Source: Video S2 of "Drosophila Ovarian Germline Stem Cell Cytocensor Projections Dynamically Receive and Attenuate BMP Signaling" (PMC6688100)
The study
The authors ask how germline stem cells (GSCs) in the fly ovary receive and control the BMP (Dpp) signal from their niche, using RNA-seq, genetics, drugs and live imaging of the cytoskeleton.

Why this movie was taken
It is part of the basic description of the germ cell cytoskeleton, with no drug or knockdown. A germarium from a 3-5 day old female is imaged ex vivo. LifeAct.GFP, which labels F-actin, is expressed only in the germline (GSCs, their daughter cystoblasts and cysts); somatic cells, including the niche cap cells, are unlabelled. Single greyscale panel, brighter meaning more F-actin. If Video S2, each frame is a maximum projection over 6.75 µm. The printed clock (min:s) runs from 00:00 to 59:00, about 1 min per frame. Scale bar 5 µm.

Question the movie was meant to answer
How is F-actin arranged at the surface of germ cells, especially GSCs where they face the niche, and does it change over about an hour?

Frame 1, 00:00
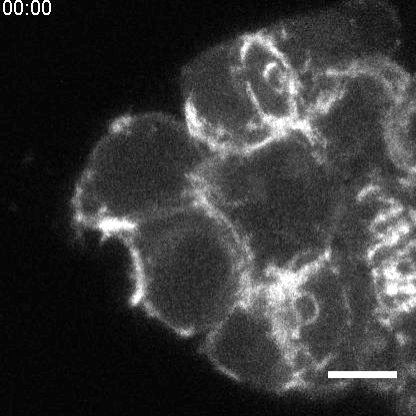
This is the front of a fly germarium, where germline stem cells (GSCs) are anchored to somatic cap cells by cadherin junctions. In this niche, cap cells supply Dpp, a short-range BMP that keeps GSCs from differentiating, and GSCs are known to reach for it with thin actin protrusions called cytonemes (PMC12415295). A daughter displaced from the niche normally loses the signal, becomes a cystoblast, and divides incompletely into a cyst joined by ring canals. LifeAct is made only in germ cells, so the cap cells must be inferred from unlabelled space. The movie asks whether germ cell cortical actin is specialised where GSCs meet the niche, and whether it is stable over an hour.

At the start, two rounded cells about 8 µm across, probably GSCs, border a dark notch that probably holds cap cells. Their F-actin is polarised: it is densest where the two cells meet at the notch and along the concave face of the lower cell, while much of their shared border is faint. A third cell above also has a thick actin patch on its niche-ward side. Short spikes at the notch could be protrusions, but one frame cannot show whether they move. In the cluster above, an actin-lined oval holds a ring just under 2 µm across, as a contact between sister cells with a ring canal in it would look when tilted toward us. In the lower cluster, a thin loop beside an actin-rich junction could be another canal or a bleb. Deeper still is a stack of bright bands, perhaps folded or interdigitated cyst membranes.

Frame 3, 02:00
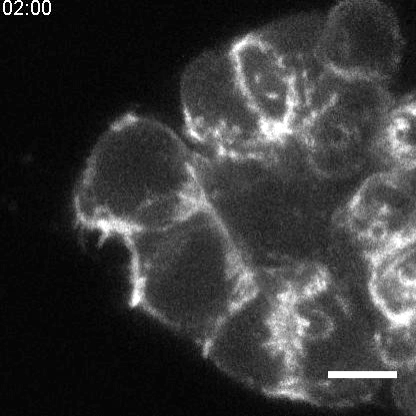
The two putative GSCs keep their dense F-actin facing the niche over these two minutes, while their other surfaces change more. The actin at the notch and along the lower cell's concave face stays in place, so this is a maintained cortical domain, plausibly held by cadherin adhesion to cap cells. Thin spikes about 1 µm long are present throughout and become more distinct and forked by 02:00, which favours short actin protrusions that are being remodelled.

The lower cell goes from rounded to angular, and actin thickens at its rear corners. Its border with the upper cell now shows two curved lines enclosing a lens, probably an overlapping or tilted membrane, or a small bulge.

The deeper cysts shift more than the niche end, so tissue movement or focus change may contribute there. The stacked bands have given way to curved cell outlines, so my earlier reading of them as folded membranes is doubtful; motion during acquisition could have produced them.

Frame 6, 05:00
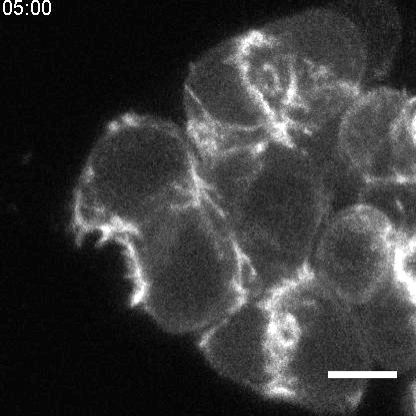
The putative GSCs hold their actin-rich niche face while remodelling the rest of their cortex within minutes. The dense F-actin along the notch persists, and the lower cell's concave face now bears a comb of short spikes where it had been smoother. Their changing number and shape strengthens the case for dynamic protrusions, probably built by branched or bundled actin and reaching toward cap cells, although contact cannot be seen.

Away from the niche, the lower cell loses its angular shape and becomes oval, and its thick rear-corner actin thins into fine strands. The lens at the GSC-GSC border has gone, replaced briefly by spiky actin at the upper cell's rear, so it was a transient membrane fold or protrusion rather than a lasting structure.

The lower cluster carries two different round structures at its junction. At 03:00 the thin loop, about 2 µm across and bulging into the rear cell, stands beside a smaller, thicker ring within the contact itself. The loop is almost gone at 04:00, while the thicker ring stays through 05:00. The lasting one is the better ring canal candidate; the loop is probably a bleb or membrane fold. In the upper cluster, the ring inside the oval is clear again at 03:00 and 04:00.

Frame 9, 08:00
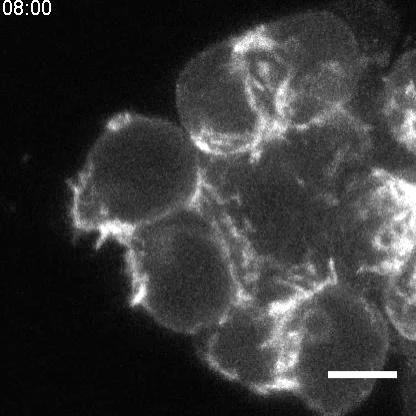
The putative GSCs round up and smooth their shared border while keeping their niche-facing actin. That border is now a single faint curve meeting the bright notch, so dense F-actin is not a general feature of germ cell contacts. Spikes at the notch keep changing, and a pointed cluster now stands where several shorter ones were. A smaller patch on the upper cell's outer edge also persists, perhaps another somatic contact.

Behind the lower cell, the fine strands first separate into two curved lines, then become a broad, ragged meshwork, probably overlapping membranes or ruffles between neighbours.

In the lower cluster, the ring within the contact is narrower at 06:00 and hard to pick out from the thick junctional actin at 07:00–08:00. At 07:00 a separate, thin ring a little over 2 µm across stands clear of the contact inside the rear cell, then is a faint disc by 08:00. It repeats the earlier loop in place and short life, so it is more likely an actin-coated bleb or infolding than a canal. Cells farther back shift too much to trace individually.

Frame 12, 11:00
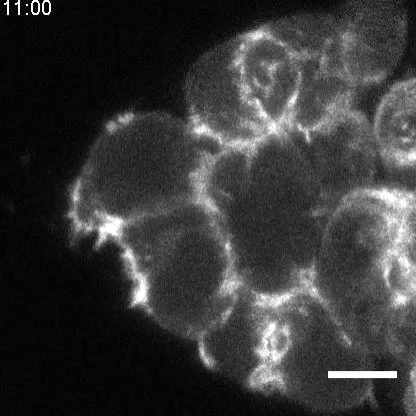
The putative GSCs keep their niche-facing F-actin while the germ cells behind them change shape and rebuild their contacts. Spikes at the notch still differ from minute to minute, but the dense cortex beneath them stays put, as expected if the niche contact anchors it. The smaller patch on the upper GSC's outer edge also persists, now broken into dots.

Behind the lower GSC, the ragged meshwork narrows into a single thick border, consistent with overlapping membranes or ruffles drawing back as the neighbouring central cell takes on a smooth, convex outline. At that cell's far corner, a short upright spike gives way to a thin line that is about 4 µm long by 11:00. The line runs along the edge of an adjoining cell, so it is probably a contact or sheet seen edge-on.

In the cluster above, the narrowed oval widens again to about 4 by 6 µm, with its ring blurred inside, as a sister-cell contact would if it tilted toward us. In the lower cluster, the thin ring in the rear cell does not return, while the ring within the contact is plain again from 09:00. Its return in the same place favours a ring canal.

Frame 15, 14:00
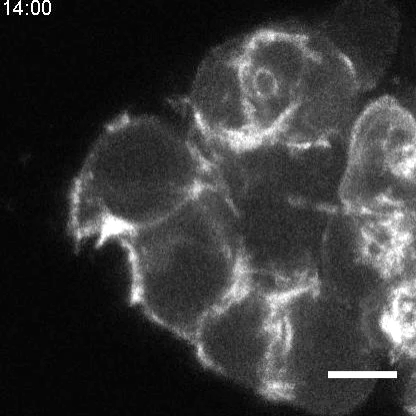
The putative GSCs keep their niche-facing F-actin while changing shape around it. The upper cell rounds up and its border with the lower GSC bows toward that cell, while the broad actin mass at the notch stays put. The lower cell's concave face loses some of its thick, knobby patches and becomes smoother, so this domain persists in place but varies in density and protrusion.

Farther back, one germ cell goes through a burst of cortical F-actin. A rounded cell about 6 µm across is hazy at 12:00, outlined by a bright rim at 13:00, and by 14:00 its actin is massed toward one side; the signal there roughly doubles within two minutes. Waves of cortical F-actin with blebbing are known in later germline cysts (PMC7941016), and one fits here, although a cell entering the projection could contribute.

In the upper cluster, the ring inside the oval sharpens at 12:00–14:00 to about 1.6 µm across. The lower contact thins to a straight border with its ring as a narrow loop at 13:00, as a canal tilting edge-on would look. A faint, segmented line about 3–4 µm long appears across the central cell and meets the deeper cells, so it is probably a cell border.

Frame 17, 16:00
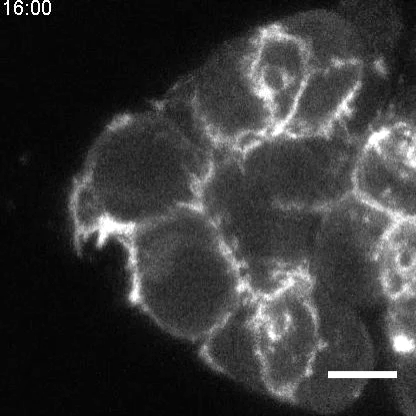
The germ cell clusters behind the GSCs change most, and two of them now show the same arrangement. In the lower cluster, the parallel actin lines open by 15:00 into a closed outline, about 4.5 by 8 µm at 16:00, with a small, irregular ring inside. In the upper cluster, the oval keeps its ring at 15:00, though it is ragged by 16:00. This fits contacts between sister cyst cells tilting toward a face-on view, with actin at the rim and a ring canal within, although tilt is inferred and the contact could also be changing shape.

Farther back, the cell that had its cortical burst finishes it: the one-sided actin shrinks to a small, very bright clump by 16:00. The faint line across the central cell is now continuous and meets the deeper cells at a three-way junction, as a border would.

The lower GSC rounds up, and its thick rear actin resolves into a beaded border. Both GSCs keep their dense niche-facing actin, while the notch spikes separate and fork.

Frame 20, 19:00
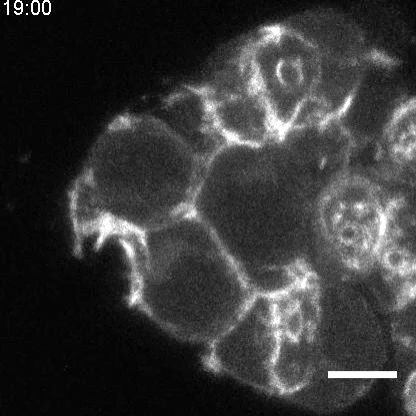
A germ cell beside the central cell starts a burst of cortical F-actin. It is dim at 17:00; at 18:00 its rounded outline is hazy with a bright line on its rear side, and by 19:00 it has a complete rim, scattered puncta and a ring about 1 µm across. A wave of cortical F-actin with blebbing, known in later cysts (PMC7941016), would do this, and the puncta and small ring could be blebs seen end-on. A contact or another cell moving into the projection would look similar.

The case for ring canals in the front cysts grows. In the upper cluster, scattered actin inside a broad rounded outline at 17:00 resolves into a clean ring about 2 µm across at 18:00, which stays at 19:00. Its front cell also shows an actin-lined pocket about 2 by 3 µm at 18:00, which opens out by 19:00. In the lower cluster, a ring clears by 17:00 but becomes elongated by 19:00 as its surrounding outline narrows, consistent with that contact tilting back edge-on.

Behind the lower GSC, the beaded actin becomes a straight, continuous border, suggesting a smoother contact. At the niche, dense actin persists; by 19:00 the lower GSC's concave face shows two arching lines, perhaps a tilted or ruffling cortex.

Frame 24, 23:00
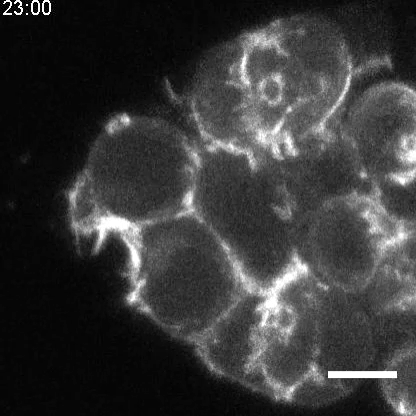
The germ cell behind the central cell completes its burst of cortical F-actin. Its whole rim is bright at 20:00, the puncta and clumps gather into one-sided masses at 21:00–22:00, and at 23:00 a dim, smooth cell lies there with dense actin only on its rear side. Brightening all round and then gathering to one side in three minutes is what a cortical actin wave would do, though the cell shifts by about 2 µm and another cell may have replaced it in the projection.

At the niche, the thin prong at the upper GSC's front edge lengthens until it reaches about 2 µm past the notch rim at 21:00, then shortens. A free tip that grows and shrinks within minutes fits a GSC cytoneme probing the niche. Both GSCs hold their niche-facing actin; the lower cell's paired arches merge into one band, so they were probably transient ruffling or tilt.

The rings in both front cysts persist, as expected of ring canals, which are stable structures. The upper one, about 1.5–2 µm across, stays visible every minute while the oval around it narrows and then breaks open; the lower one is clear again from 20:00. Short pegs appear from the upper cluster toward the central cell at 22:00–23:00, probably small protrusions or folds.

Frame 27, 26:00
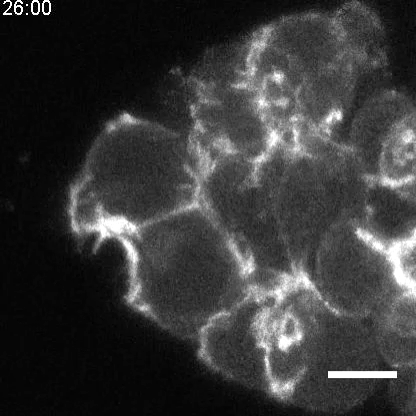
The cyst cells keep changing behind the anchored GSCs, and a central border comes into view. The actin spike at the three-way junction sharpens by 25:00 and by 26:00 runs into a faint line between two dim cells, so it was probably the foot of that border rather than a free protrusion. The isolated hook nearby fades over the same minutes.

In the upper cluster, the ring is clear at 24:00, a slanted slit at 25:00 and only puncta at 26:00, while the cluster's outline turns ragged. A canal tilting or leaving the projection is likelier than disassembly. The lower cluster's ring persists, gaining a dense clump beside it.

The cell with dense rear actin is hazy all over at 24:00–25:00, then dim again at 26:00, as a thick bar sharpens along its contact with the cells behind. Weak cortical actin spreading and then withdrawing to that contact would do this, as would movement in depth.

Both GSCs keep their niche-facing actin. The lower cell's concave band becomes smoother and the longest notch spike shortens, while the upper GSC turns angular and short spikes line its rear contact, suggesting local membrane remodelling there.

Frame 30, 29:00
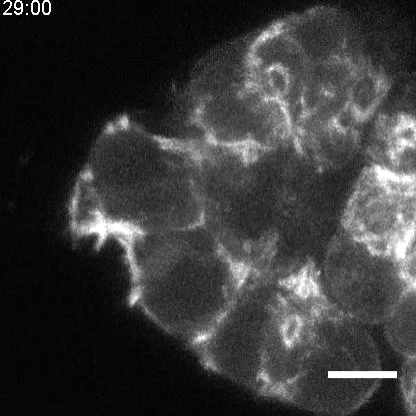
A germ cell behind the central cells builds up cortical F-actin. A dim rounded profile lies between two thick actin bars at 27:00–28:00; at 29:00 its whole face fills with a bright meshwork, while the cell beside it stays dim. A wave of cortical F-actin, as known in later cysts (PMC7941016), can switch on this fast, so new assembly is at least as likely as a cortex swinging face-on or moving into the projection. The central border fades, leaving a ragged actin clump at its foot.

The upper cluster's ring returns. It is clear from 27:00 and still nearly 2 µm across at 29:00, so its loss at 26:00 was probably a canal tilting or leaving the projection, not disassembly. The lower ring also persists, and the dense clump beside it disperses.

The upper GSC loses its rear spikes as it rounds up by 27:00, then stretches rearward, with an actin-rich strand at its outer shoulder. The GSC-GSC border becomes hard to follow except at its rear corner. Niche-facing actin holds, but the lower GSC's band thins, so its density fluctuates while its position does not.

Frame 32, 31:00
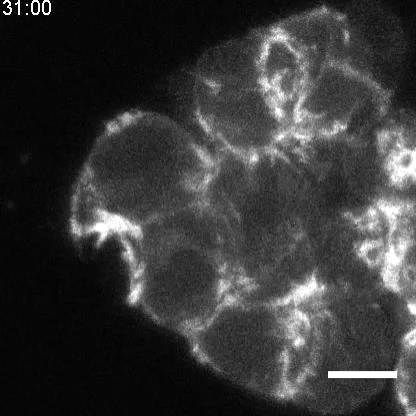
The upper GSC rounds up while its niche-facing actin stays put. Its outer-shoulder strand is lost by 30:00, and by 31:00 the cell is smoothly domed, with actin gathered in a thick rear patch and a narrow gap separating it from the upper cluster. That fits release or peeling of a rear contact, though depth movement could contribute. The GSC-GSC border returns as a faint arc. The lower GSC's concave band thickens and becomes beaded, so its earlier thinning was reversible; its rear actin loosens into a meshwork.

Behind them, the upper cluster's ring narrows to a slit at 30:00, then sits ragged inside a closed oval about 3 by 6 µm. The lower contact narrows around its own ring, suggesting a tilt toward edge-on. The clump nearby becomes a wedge continuous with a cell border.

Farther back, the meshwork-filled profile breaks into clumps, revealing a ring about 1.5–2 µm across by 31:00, possibly another ring canal.

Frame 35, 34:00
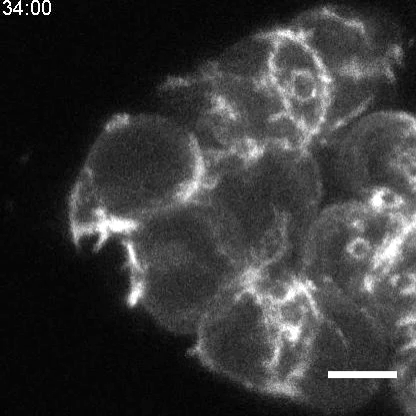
The burst of cortical F-actin behind the central cell dies down, and this gives a clear view of a small ring. The actin clumps spread apart by 33:00 and leave the ring alone inside a dim, rounded profile. It stays about 1.5 µm across through 34:00, which strengthens the ring canal reading. A second rounded profile enters beside it, and a dark cleft now separates both from the central cell, perhaps occupied by unlabelled escort cell processes. In the upper cluster, the ring is tilted at 33:00, then nearly face-on within a broader oval at 34:00.

The upper GSC's ragged rear patch consolidates by 33:00 into a smooth, thick arc, while a strand still reaches the upper cluster, so its rear contact had not fully released. The lower GSC rounds up as its rear meshwork gathers into a clump at the junction with its neighbours.

Niche-facing actin persists, but the lower cell's band thins and nearly separates from the notch patch.

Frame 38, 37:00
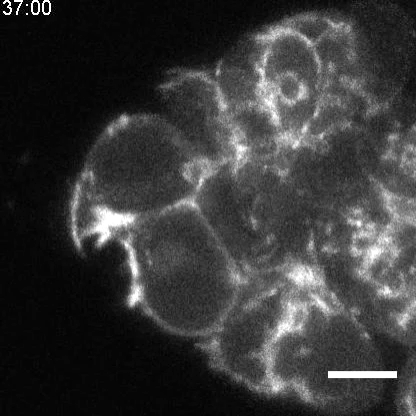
The two GSCs tighten their rear contacts while keeping their niche-facing actin. The upper GSC's thick rear arc thins by 35:00, then the cell draws to a point. By 37:00 an actin-lined loop about 2 µm across sits at that corner, perhaps a membrane fold or bleb; a bridge to a daughter is possible, but one view cannot show it. The GSC-GSC border now meets the lower GSC's rear border at a sharp three-way junction, and a thin, even cortex outlines most of the lower cell, consistent with smoother contacts or a more edge-on view. At the notch, actin broadens into a denser mass and again reaches the lower cell's band, while the prong at the upper GSC's front edge grows long again.

In the upper cluster, the ring is ragged at 35:00 but round again by 37:00, further supporting a stable canal. Farther back, several small rings appear at 35:00, possibly canals of one cyst or blebs seen end-on, then blur into clumps as the dark cleft loses its clear edges. Renewed cortical actin or depth movement could do this.

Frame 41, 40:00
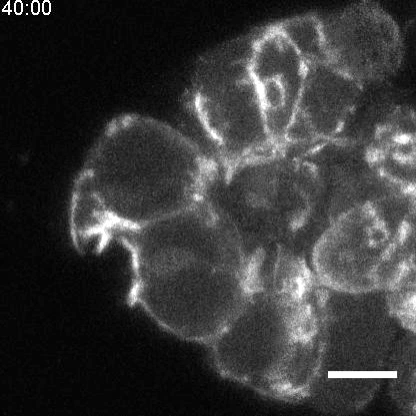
The GSCs hold their niche-facing actin while remodelling the rear contacts they had just tightened. The loop at the upper GSC's rear corner is gone by 38:00, which favours a transient fold or bleb over a lasting bridge, and by 40:00 the cell is rounder with a ragged actin patch there. The sharp three-way junction is lost as the lower GSC rounds up. At the notch, the dense mass resolves into separate forked spikes, suggesting that protrusions are remodelled on a retained actin-rich base.

In the upper cluster, the ring is last clear at 38:00, obscured among converging lines at 39:00, then back as a tilted oval inside a narrowed contact. The ring returns near its old position, so a stable canal within a reshaping or tilting contact explains it better than a new structure.

Farther back, the clumps give way by 40:00 to a smooth-edged profile about 6 µm across with a ring of about 1.3 µm near its rear, and the dark cleft beside the central cell returns. The profile's cortex is still only moderately bright; either a cell coming into view or the start of a cortical actin burst would fit.

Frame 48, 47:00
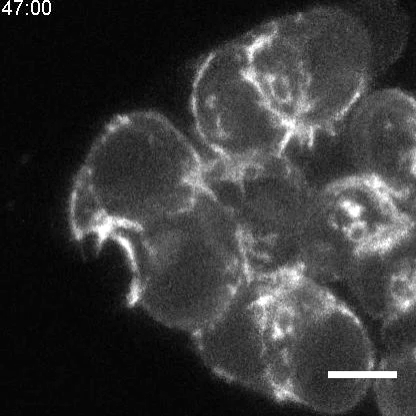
A germ cell deep behind the central cell goes through another burst of cortical F-actin. At 41:00 a second rounded profile overlaps the first, with a brighter rim and a small ring; by 42:00 that rim is intense all round, by 43:00 only one-sided bars remain, and by 45:00 most of the signal has gone. At 46:00–47:00 a thick cortex enclosing a ring and actin clumps appears in the same area. Rise and one-sided collapse within three minutes fit a cortical actin wave, although a different cell arriving in the projection would also fit, especially for the last profile.

The two front cysts now look like pairs of rounded germ cells joined across an actin-rich contact. In the upper cluster, the ring stays visible throughout, roundest around 44:00 and tilted by 47:00, while a smooth cell swells into view behind it. In the lower cluster, the contact narrows to a bar at 42:00, then broadens around a ring about 1–1.5 µm across. These could be two-cell cysts or parts of larger ones.

Both GSCs retain niche-facing actin; the lower cell's band thickens and by 47:00 is split in two near the notch. Their shared border sharpens, then fades, while strands fan out at the upper cell's rear, suggesting continued contact remodelling.

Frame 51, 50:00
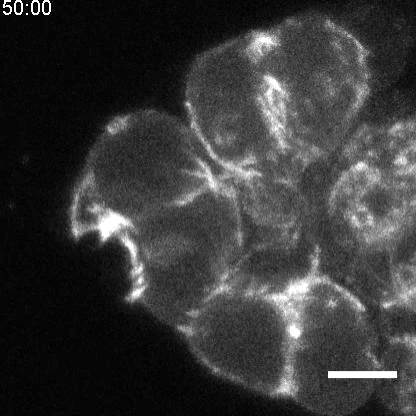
The two-cell contacts in both front cysts swing toward edge-on, giving different views of probable ring canals. In the lower cluster, the broad contact narrows by 49:00 to a straight border between two smooth cells. By 50:00 it carries a bright spot just under 1 µm across, as expected of a canal seen from the side, though a local actin clump would look similar. In the upper cluster, the tilted ring stretches into a narrow loop about 5 µm long, too long for the earlier canal alone, so it probably includes folded contact membrane.

Farther back, the thick cortex opens into lobes and then a hazy meshwork, but a ring about 1.5 µm across remains beside it, clearest at 49:00. A thin upright border reappears above the lower cluster.

The GSCs keep their niche-facing actin. The lower cell's band doubles at 48:00, then becomes single and knobby, while the notch mass thickens. The fanned strands at the upper GSC's rear gather into a sharper junction, with the shared border redrawn there.

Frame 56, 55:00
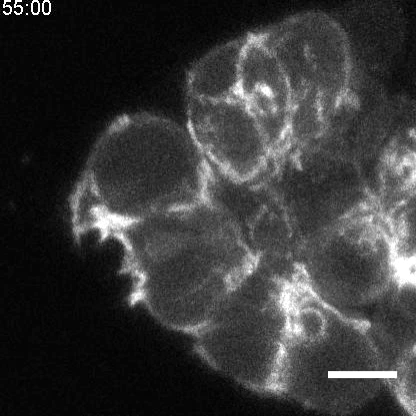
The lower GSC's niche face turns spiky while the domain beneath it stays put. Its band becomes jagged from 53:00, and the prong at the upper GSC's front edge lengthens again at 52:00–54:00. The lower GSC's rear contact thickens as the upper GSC rounds up, so protrusions and contacts remodel around a retained niche domain.

In the lower cluster, the bright spot on the straight border opens into a slit by 54:00, as a canal seen from the side might. At 55:00 a thin ring nearly 2 µm across appears next to that slit, inside the rear cell, and the slit is still on the border. The ring is therefore a second structure, probably a bleb or infolding like the ones seen there at 00:00–03:00 and 07:00.

In the upper cluster, a second ring about 1.5 µm across appears in the front cell at 51:00, then blurs into a clump. By 55:00 a border crosses that cell while the main contact opens into an oval. My two-cell reading was probably too simple: this cyst may have at least three cells, with the border turning into view rather than forming by division.

Farther back, a ring persists to 53:00. Beside it another germ cell's rim is bright at 52:00 and intense on one side at 53:00, another likely cortical actin wave; then a dim rounded cell with dense rear actin moves in.

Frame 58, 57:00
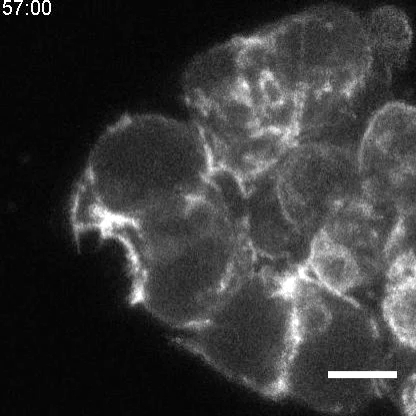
The lower GSC smooths its niche face without losing the actin beneath it. Its jagged spikes are fewer by 56:00, and by 57:00 they have given way to an almost continuous, thick band, so the spiky phase lasted only minutes while the niche domain held. Thin spikes remain at the notch. Away from the niche, the GSC-GSC border fades to an isolated patch and the lower cell's thick rear actin thins into a line, then a ragged strip, again showing more labile contacts there.

In the upper cluster, the oval contact and crossing border break into a meshwork around a small loop, probably as contacts tilt or leave the projection.

In the lower cluster, the thin ring in the rear cell is still round at 56:00 and a dim outline at 57:00, while the border beside it stays sharp. It fades without narrowing to a slit, as a bleb or infolding losing its actin would and a canal in that border would not.

Farther back, the dim rounded cell shrinks in profile from about 6 µm at 55:00 to a hazy disc about 3 µm across with a dark centre at 57:00. A cell leaving the projection or drawing back a bulge would fit. Several outlines change there together, so tissue movement is likely.

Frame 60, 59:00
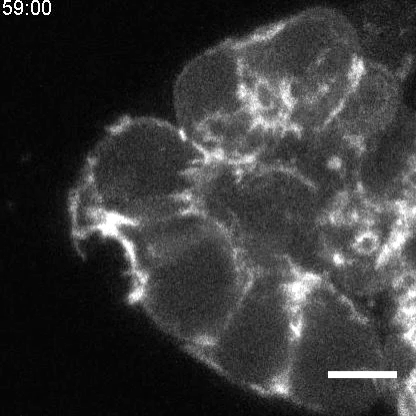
The GSCs end the hour with their dense niche-facing F-actin in place, while their rear contacts are still being rebuilt. The lower GSC's band is a thin, smooth arc at 58:00, then knobby with short spikes again at 59:00, as would be expected if protrusions turn over on a retained cortical base. The upper GSC's rear contact first forms a continuous border, then breaks into short finger-like spikes within a minute, probably ruffling or interdigitating membrane.

In the upper cluster, the meshwork resolves by 58:00 into a straight border and a ring about 2 µm across. By 59:00 clumps surround the ring and a thick actin bar borders another cell behind, supporting a cyst of at least three cells. In the lower cluster, the thin ring in the rear cell is gone by 58:00, confirming a structure of only a few minutes, while the border keeps a small slit-like loop at 59:00, probably its canal from the side. Farther back, the hazy profile vanishes and a ring about 1.7 µm across sharpens, probably another canal.

Over the hour, the niche domain's position is stable, but its density and protrusions are not; the movie shows neither cap cell contact nor BMP signalling directly.

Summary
In the fly ovary, cap cells anchor germline stem cells (GSCs) through cadherin junctions and supply short-range Dpp, which GSCs reach with actin cytonemes (PMC12415295). Here two putative GSCs keep dense cortical F-actin around an unlabelled notch, probably occupied by cap cells, from 00:00 to 59:00. On this retained base, short spikes change shape and number within minutes. The lower GSC's band is smooth around 14:00, spiky by 53:00–55:00, nearly continuous at 57:00 and knobby at 59:00. The border between the GSCs stays mostly faint, and their rear contacts thicken, fray and re-form throughout, with a loop at 37:00 and finger-like spikes at 59:00.

Behind them, the upper cluster's ring of about 2 µm is there from 00:00 and repeatedly blurs and returns close to the same place, as a ring canal in a tilting or reshaping contact would. The lower contact also carries a ring, and beside it thin rings of about 2 µm come and go within minutes (00:00–03:00, 07:00, 55:00–57:00), probably blebs or infoldings. Farther back, germ cells brighten around the whole cortex, then gather actin to one side within minutes (12:00–16:00, 18:00–22:00, 41:00–43:00). Cortical actin waves with blebbing are known in later cysts (PMC7941016); movement in depth probably contributes. No division is visible.

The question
The movie answers partly. Within the two putative GSCs, F-actin is polarised: it is densest at the notch and along the lower cell's concave face, while much of their shared border is faint (00:00, 14:00, 40:00, 59:00). This domain keeps its position: on average 85% of its bright area is still bright one minute later and 67% forty minutes later, against 51% and 23% for the GSCs' rear and shared contacts. Its density and spikes do change (smooth versus spiky, 53:00–58:00; forked notch spikes, 40:00). Actin at rear and deeper contacts can be just as bright but is less stable in place. GSC identity, cap cell contact and Dpp reception are inferred, because somatic cells and signalling are unlabelled. Mean brightness is nearly identical in every frame, which suggests normalisation, so a slow overall change in F-actin could not be seen. One germarium in projection, sampled each minute, cannot give spike lifetimes or show how general this is.

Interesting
1. The upper GSC seems to extend a thin front lobe beside the notch. By 15:00 two actin lines enclose a dim pocket there, and a fine prong at its edge reaches about 2 µm past the notch rim at 21:00, is shorter around 30:00 and 49:00, and longer again at 37:00 and 53:00. It may wrap a cap cell and probe for Dpp. Confidence is good for the prong's length changes, moderate for the lobe, low for function. Labelling cap cell and GSC membranes and imaging in 3D would test this.

2. A small actin patch on the upper GSC's outer edge persists all hour, away from the notch. It could be a second anchor, perhaps to an escort cell or the germarium sheath. Persistence is certain, identity is a guess. Stain for E-cadherin and integrin with a somatic membrane marker.

3. Deeper germ cells show bursts of cortical F-actin while the GSC niche domain stays steady, so cortical waves may begin as germ cells leave the niche and differentiate. Confidence is moderate for bursts, low for their link to stage. Image LifeAct with a myosin marker in 3D, with a differentiation reporter, and track ring canals (Pavarotti-GFP) to separate waves from cell movement.

